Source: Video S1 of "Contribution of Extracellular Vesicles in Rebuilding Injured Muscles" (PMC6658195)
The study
The article reviews how injured skeletal muscle fibers repair their plasma membrane and how damaged muscle regenerates, with emphasis on membrane trafficking and communication between cells. It includes some live imaging of injured fibers.

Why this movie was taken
It illustrates the response of living fibers to a focal membrane injury. A pair of live myofibers in an intact mouse biceps muscle is injured with a pulsed laser about 20 s into the video; the injury site is not marked in the two frames seen. Mouse genotype is not stated. Green is FM 1-43, a membrane-impermeable, membrane-binding dye present in the buffer; it labels the sarcolemma and other membrane it can reach. Single-panel confocal time lapse, 118 frames. The printed clock runs from about 2.4 s to 3 min 0.7 s, so frames average about 1.5 s apart. It appears to read h:min:s.ms, although the caption says min:ss.msec. Scale bar 10 µm.

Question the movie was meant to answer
After a focal laser injury, does the dye-labelled membrane in and around the fibers change, and if so how, where and when?

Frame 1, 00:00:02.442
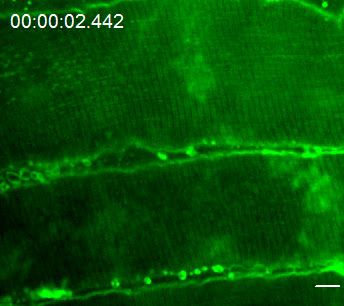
Two living myofibers lie side by side in intact biceps, the lower about 43-45 µm wide and the upper at least 53-60 µm, each a long multinucleate cell bounded by a sarcolemma that keeps millimolar extracellular calcium away from the contractile apparatus. FM 1-43 stays outside an intact cell and fluoresces once inserted in membrane, so it outlines the two facing sarcolemmas as separate lines with a narrow interstitial cleft between them. Regular cross-striations about 2.4-2.5 µm apart in both fibers probably reflect dye in the transverse tubules, sarcolemmal invaginations open to the buffer, and indicate that the sarcomeres are in register at a relaxed length. The bright bodies and small rings along the fiber borders are membrane-bound structures the dye has reached; they could be interstitial or capillary cells, vesicles or debris, and a single optical section cannot tell which.

The laser will open a hole in this barrier. In other work on muscle, calcium entering through such a hole triggers repair involving dysferlin, annexins and vesicle trafficking, while FM dye enters and binds internal membranes until the hole seals. Dye accumulation would therefore report both breach and repair.

At 2.4 s, before injury, the sarcolemmas look continuous and neither fiber shows a focal entry site. The hazy interior patches already present are probably out-of-focus surface membrane, and form a baseline for later comparison.

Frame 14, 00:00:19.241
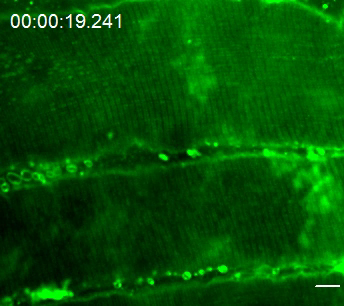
Neither fiber has yet taken up FM 1-43 focally, so through 19.2 s there is no sign of an open, dye-admitting wound. Both interiors keep their regular striations at an unchanged spacing of about 2.3-2.5 µm, with no contraction clot or shortening, which a large calcium entry could provoke. The hazy patches persist without spreading, as expected if they were out-of-focus surface membrane.

One spot is being hit, however. Between the two bright bodies in the cleft, both facing sarcolemmas and the adjacent upper-fiber cytoplasm lose about 40% of their signal over a patch nearly 20 µm across, while tissue elsewhere changes by only a few percent and drifts less than 2 µm. The loss comes in three sudden steps, at about 5-6, 13-14 and 17-18 s. Each step coincides with a skip of about half a second in the otherwise regular 1.2 s clock, and the patch brightens slightly between steps. Repeated brief laser exposures that bleach the dye, with fresh FM 1-43 partly refilling the membrane, probably explain this better than focus drift. Loss of signal does not demonstrate a breach; a rise in dye starting there would.

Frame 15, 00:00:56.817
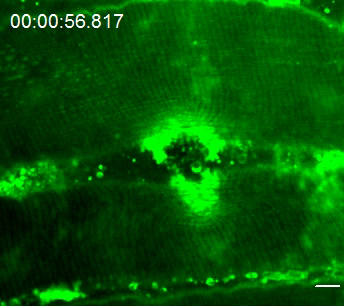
Both fibers have been breached where they face each other: FM 1-43 now fills a cap about 33 µm wide in the upper fiber and a wedge about 20 µm wide in the lower, flanking a dark, debris-speckled core across the cleft. The clock jumps 37.6 s between this frame and the last, so the breach, the first dye entry and any fast repair were not recorded. Dye entering through the holes probably binds internal membranes such as sarcoplasmic reticulum and mitochondria. The core lies over the patch that had dimmed in steps, which supports laser exposure there before the breach; it is probably ablated or bleached material, or a cavity left as the torn ends retract.

Striations in both fibers bend around the wound, and their spacing has changed. Beside the upper cap it falls from about 2.4 to 2.25 µm, and in the lower fiber on the side of the wound with a faint ring in the cleft it falls from about 2.5 to 2.3 µm. The lower fiber's other side is instead stretched from about 2.3 to 2.6 µm. This is what local contraction pulling on the neighboring sarcomeres would produce, probably driven by calcium entry, though calcium is not imaged. Beside the wound the cleft has widened and its bodies have been displaced.

The dye remains local, but binding near its entry could explain that without resealing.

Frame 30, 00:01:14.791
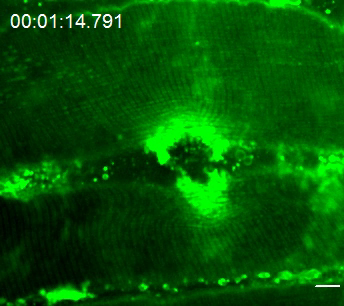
Both fibers are still gaining FM 1-43 near their wounds. Over these 18 s the upper cap keeps its width of about 33 µm, but its saturated band deepens from about 8 to 10 µm while the edge facing the core stays put, and tissue just beyond it brightens by about 5% as distant tissue fades. The lower wedge widens by about 1 µm. Dye is therefore probably still entering or spreading from loaded membranes, although a small focus change could contribute. The patches are saturated, so further accumulation inside them would be hidden. The core stays open and largely free of dye, with no continuous membrane visible across either wound.

The fibers are also sliding unequally. The lower fiber's outer border moves about 3-5 µm lengthwise, its wound about 3 µm, the upper wound about 1 µm, and the upper fiber's far border less than 1 µm. This shear could reflect calcium-driven contraction in the injured fibers, though whole-muscle movement could also produce it.

A ring-shaped vesicle in the core disappears within a few seconds, and a small cup then appears on the lower fiber's wound lip. Fusion with the lip is possible, but the vesicle may simply have left focus.

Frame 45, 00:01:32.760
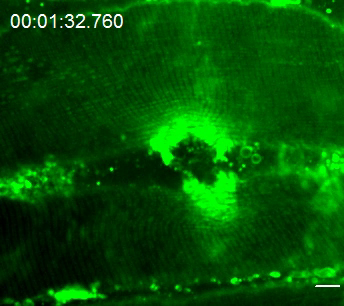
Dye uptake is slow in both fibers: the lower fiber's FM 1-43 wedge widens by about 1-1.5 µm, mainly along the side toward the vesicles, while the upper cap remains about 33 µm wide and 10 µm deep. Tissue just beyond the cap still brightens by a few percent, so entry or spread has not clearly stopped. The core has not filled, and no continuous membrane yet spans either wound.

The lengthwise shear continues at about the earlier rate, and the sarcomeres point to its source. In the lower fiber, striations on the ring side of the wound are now only about 2.2-2.3 µm apart, against about 2.5 µm before injury, while those on the other side are stretched to 2.6-2.7 µm. Tissue beside the upper cap is also short, at about 2.2 µm. Local contraction pulling the rest of the lower fiber along therefore fits better than drift of the whole muscle, although all border bodies slide the same way, by 3.5-4.8 µm, and the upper fiber's far border barely moves.

Two 4-5 µm rings beside the wound sharpen and separate. They could be swelling vesicles or blebs, but another ring in the cleft fades to a spot, so focus shift is likely.

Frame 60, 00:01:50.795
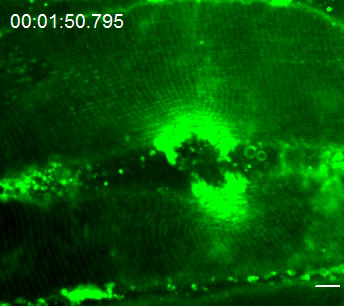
FM 1-43 advances farther into the upper fiber about 90 s after the injury time given for the movie. The cap keeps its width of about 33-34 µm but deepens from about 10 to 11 µm, and tissue up to roughly 10 µm beyond it brightens by 7-10% while distant parts of the fiber hardly change. The lower fiber's wedge widens by 1 µm or less without extending noticeably deeper. Dye is thus still spreading from the upper wound, through an open hole or by redistribution along internal membranes, and no continuous membrane closes either wound.

The lower fiber slides faster: its outer border travels about 6 µm, its wound about 4 µm and the upper wound under 2 µm, while the upper fiber's far border stays put. This graded shear carries the two wounds another 2 µm or more out of register. Within the lower fiber the tissue on the ring side of the wound moves less than the tissue behind it, so that side is being packed together, as shortening there would produce.

The two rings beside the wound keep their size and spacing, which argues against continued swelling or fusion. Small round bodies appear beside the upper wound's opposite shoulder. They could be shed membrane vesicles, but the cluster farther along the cleft changes too, so they may have drifted into focus.

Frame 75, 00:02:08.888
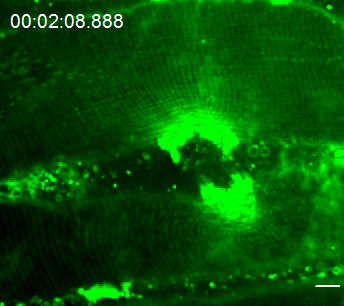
The lower fiber's bright FM 1-43 wedge has plateaued at about 22-23 µm wide, but dye keeps spreading in the upper fiber. There the cap narrows slightly, from about 34 to 32-33 µm, while tissue just beyond it brightens by another 4-8%, and a fainter rise now reaches tissue nearly 20 µm from the original cap edge. Nearly 110 s after the stated injury time this argues against a complete halt of dye movement, though membrane loaded earlier could be passing dye onward behind a closed hole. Neither wound lip advances and the core stays open, so nothing here shows a repair patch forming.

The lower fiber's outer border slides about 6.5-7 µm, its wound about 3.5 µm and the upper wound about 1 µm, putting the wounds roughly 12 µm out of register. The nearest dye-loaded points of the two wounds separate from about 5.5 to 9 µm. Sarcomeres beside and beyond the upper cap are now only about 2.15-2.2 µm long, so contraction around the wound continues.

A spot about 1.5 µm across appears at the lower wound's lip at about 115 s, moves roughly 6 µm away along the cleft within about 5 s, and then stops. It is probably a vesicle or fragment released from the wound, although it could have risen into focus there.

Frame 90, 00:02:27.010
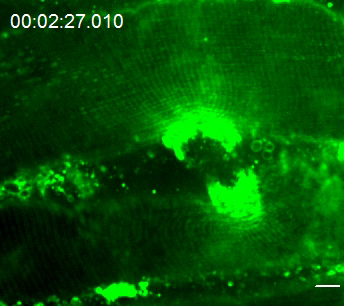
The upper fiber still gains FM 1-43 deep to its wound about 127 s after the stated injury time. The cap stays near 32 µm wide, but its bright band thickens from about 11.5 to 12.5 µm and the tissue beyond it continues to brighten, by about 2-6%, while distant tissue fades. The lower wedge stays near 21-23 µm. Continued entry, slow spread along internal membranes, and closer packing of membrane as the fiber shortens could each contribute. The dye-marked margins do not converge across the core, and no continuous membrane bridges either wound.

Shear continues: the lower fiber's outer border slides about 6-7 µm behind the wound, its wound about 2.5 µm and the upper wound about 1.5 µm. Bodies on that border beyond the wound now move less than those behind it, so the border is starting to shorten there, consistent with contraction on the wound's ring side.

One bright spot in the cleft near the lower wound, the possible vesicle noted earlier, moves about 9-10 µm away from the wound, against the shear, within roughly 8 s. It then drifts with the tissue. This suggests a loose vesicle or debris carried by local fluid and then caught, though the frames do not show what moved it.

A third ring sharpens beside the existing pair. A faint outline was already there, so it more likely came into focus than formed anew.

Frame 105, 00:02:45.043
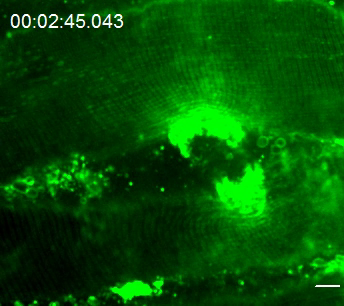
Dye continues to spread in the upper fiber while both fibers shorten around their wounds. The cap narrows from about 32 to 30 µm and the lower wedge from about 21-22 to 19-21 µm, and in each the trailing edge moves farther than the leading edge. The tissue beyond the cap nonetheless brightens by another 4-9%. Packing of dye-loaded membrane accounts for some of this, but the unshortened far side of the fiber does not brighten.

The shortening is visible in the sarcomeres: striations just beyond the cap are now about 2.0 µm apart, against about 2.5 µm before injury, while those near the far ring-side end of the upper fiber stay at about 2.4 µm. Along the lower fiber's outer border, bodies behind the wound slide 4-6 µm while those beyond it move less than 2 µm. Active contraction near the wounds is therefore more likely than squeezing of the whole muscle, though calcium is not imaged.

Shear still carries the lower wound farther than the upper one. The wounds come about 1 µm nearer across the cleft, but neither lip extends and no membrane bridges the core, so resealing remains unproven.

Beside the wound, two rings separate by about 2 µm without obvious swelling, suggesting loosely held vesicles. A spot sharpens near the upper cap's opposite shoulder, probably from a faint body already there.

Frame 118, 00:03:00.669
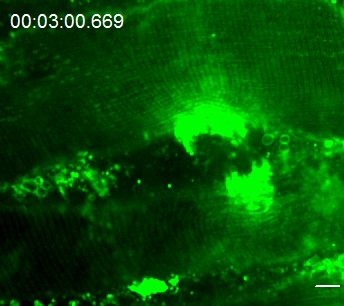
Both fibers go on shortening around their wounds, and the upper one is still gaining dye beyond its cap. The cap narrows from about 30-31 to 29 µm and the wedge by less than 1 µm, as trailing edges outrun leading ones, while the cap's bright band thickens from about 13 to 13.5 µm and the tissue beyond it brightens by a further 6-7%. Some of that gain could be membrane packed closer by the shortening.

Along the lower fiber's outer border, a large body on the trailing side slides about 6.5 µm while a spot nearer the wound moves under 2 µm, closing their spacing by 4-5 µm. Bodies on that border beyond the wound drift back toward it by about 2-3 µm. The two sides now converge, and striations just beyond the upper cap are about 1.9-2.0 µm apart, roughly 20% below their length before injury, while the far ring-side end of that fiber keeps its spacing. Calcium-driven contraction at the wounds is the likely cause; focus shift alone would not shorten the spacing.

About 160 s after the stated injury time, the core is still open, with no visible membrane across either wound. Dye stays concentrated at the wound margins, but its slow spread into the upper fiber means complete resealing there cannot be claimed. The rings beside the wound persist without swelling or fusing.

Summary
A myofiber depends on its sarcolemma to exclude extracellular calcium. FM 1-43 outlines that barrier from outside and brightens internal membranes only where it gains entry. Through 19.2 s both fibers excluded the dye, although the membrane where the wound later appeared dimmed in three sudden steps, probably from brief laser exposures. By 56.8 s both were breached there: dye loaded a cap in the upper fiber and a wedge in the lower, around a dark core.

The wedge widened slightly until about 111 s and then leveled off. The upper cap kept its width at first but deepened from about 8 to 13.5 µm by the end, and tissue beyond it brightened steadily while distant tissue faded. Meanwhile sarcomeres near both wounds shortened, the lower fiber slid past the upper, and both dye patches narrowed. At 180.7 s the core remained open, with no membrane visible across either wound. In other work, annexins form a repair cap within seconds (PMC9431694) and dysferlin gathers at the injury with annexin A2 after calcium entry (PMC7565960). This movie labels none of these.

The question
Partly answered. The dye-labelled membrane clearly changes: FM 1-43 accumulates inside both fibers on either side of their shared cleft, absent at 19.2 s and strong by 56.8 s. No frames were recorded in those 37.6 s, so the onset and fastest phase are missing. Most dye stays at the wound margins, but in the upper fiber a weaker signal keeps rising, by about 45-50% from 56.8 to 180.7 s at roughly 8 µm beyond the original cap edge, and later and less farther out.

Whether the fibers resealed is not answered. In laser-injured mouse biceps, FM 1-43 influx separates fibers that repair in calcium from those that fail without it (PMC4678367), but there is no such comparison here. The slow rise could mean continued entry, dye redistributing behind a closed hole, membrane packed closer by shortening, or some focus change. The patches are saturated, no repair cap is visible, and a single plane could miss one.

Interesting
First, sarcomeres shorten around the wounds. Next to the upper cap their spacing falls from about 2.4-2.5 to 1.9-2.0 µm, while the far ring-side end of that fiber stays near 2.4 µm. The lower fiber shortens on the ring side of its wound and is stretched on the other, from about 2.3 to 2.7 µm. Elsewhere, calcium entering through damaged membrane drives hypercontraction (PMC10499977). I am fairly confident of local contraction, less so of calcium. Calcium imaging, with and without external calcium or a myosin inhibitor, would test it.

Second, the lower fiber's outer border slides almost 40 µm on the trailing side, while the upper fiber's far border moves only a few. The stretched and shortened regions suggest that the contracting side pulls the fiber along, though whole-muscle movement may add to it. Uninjured controls and fiducial beads would separate them.

Third, rings 4-5 µm across persist beside the wound, two at 110.8 s and three by 147.0 s, and a small spot leaves the lower wound's lip at about 115 s and travels along the cleft. They may be shed vesicles or blebs, but focus shift could have revealed existing structures, so confidence is low. Fast z-stacks, a genetically labelled sarcolemma and annexin reporters would show their origin.

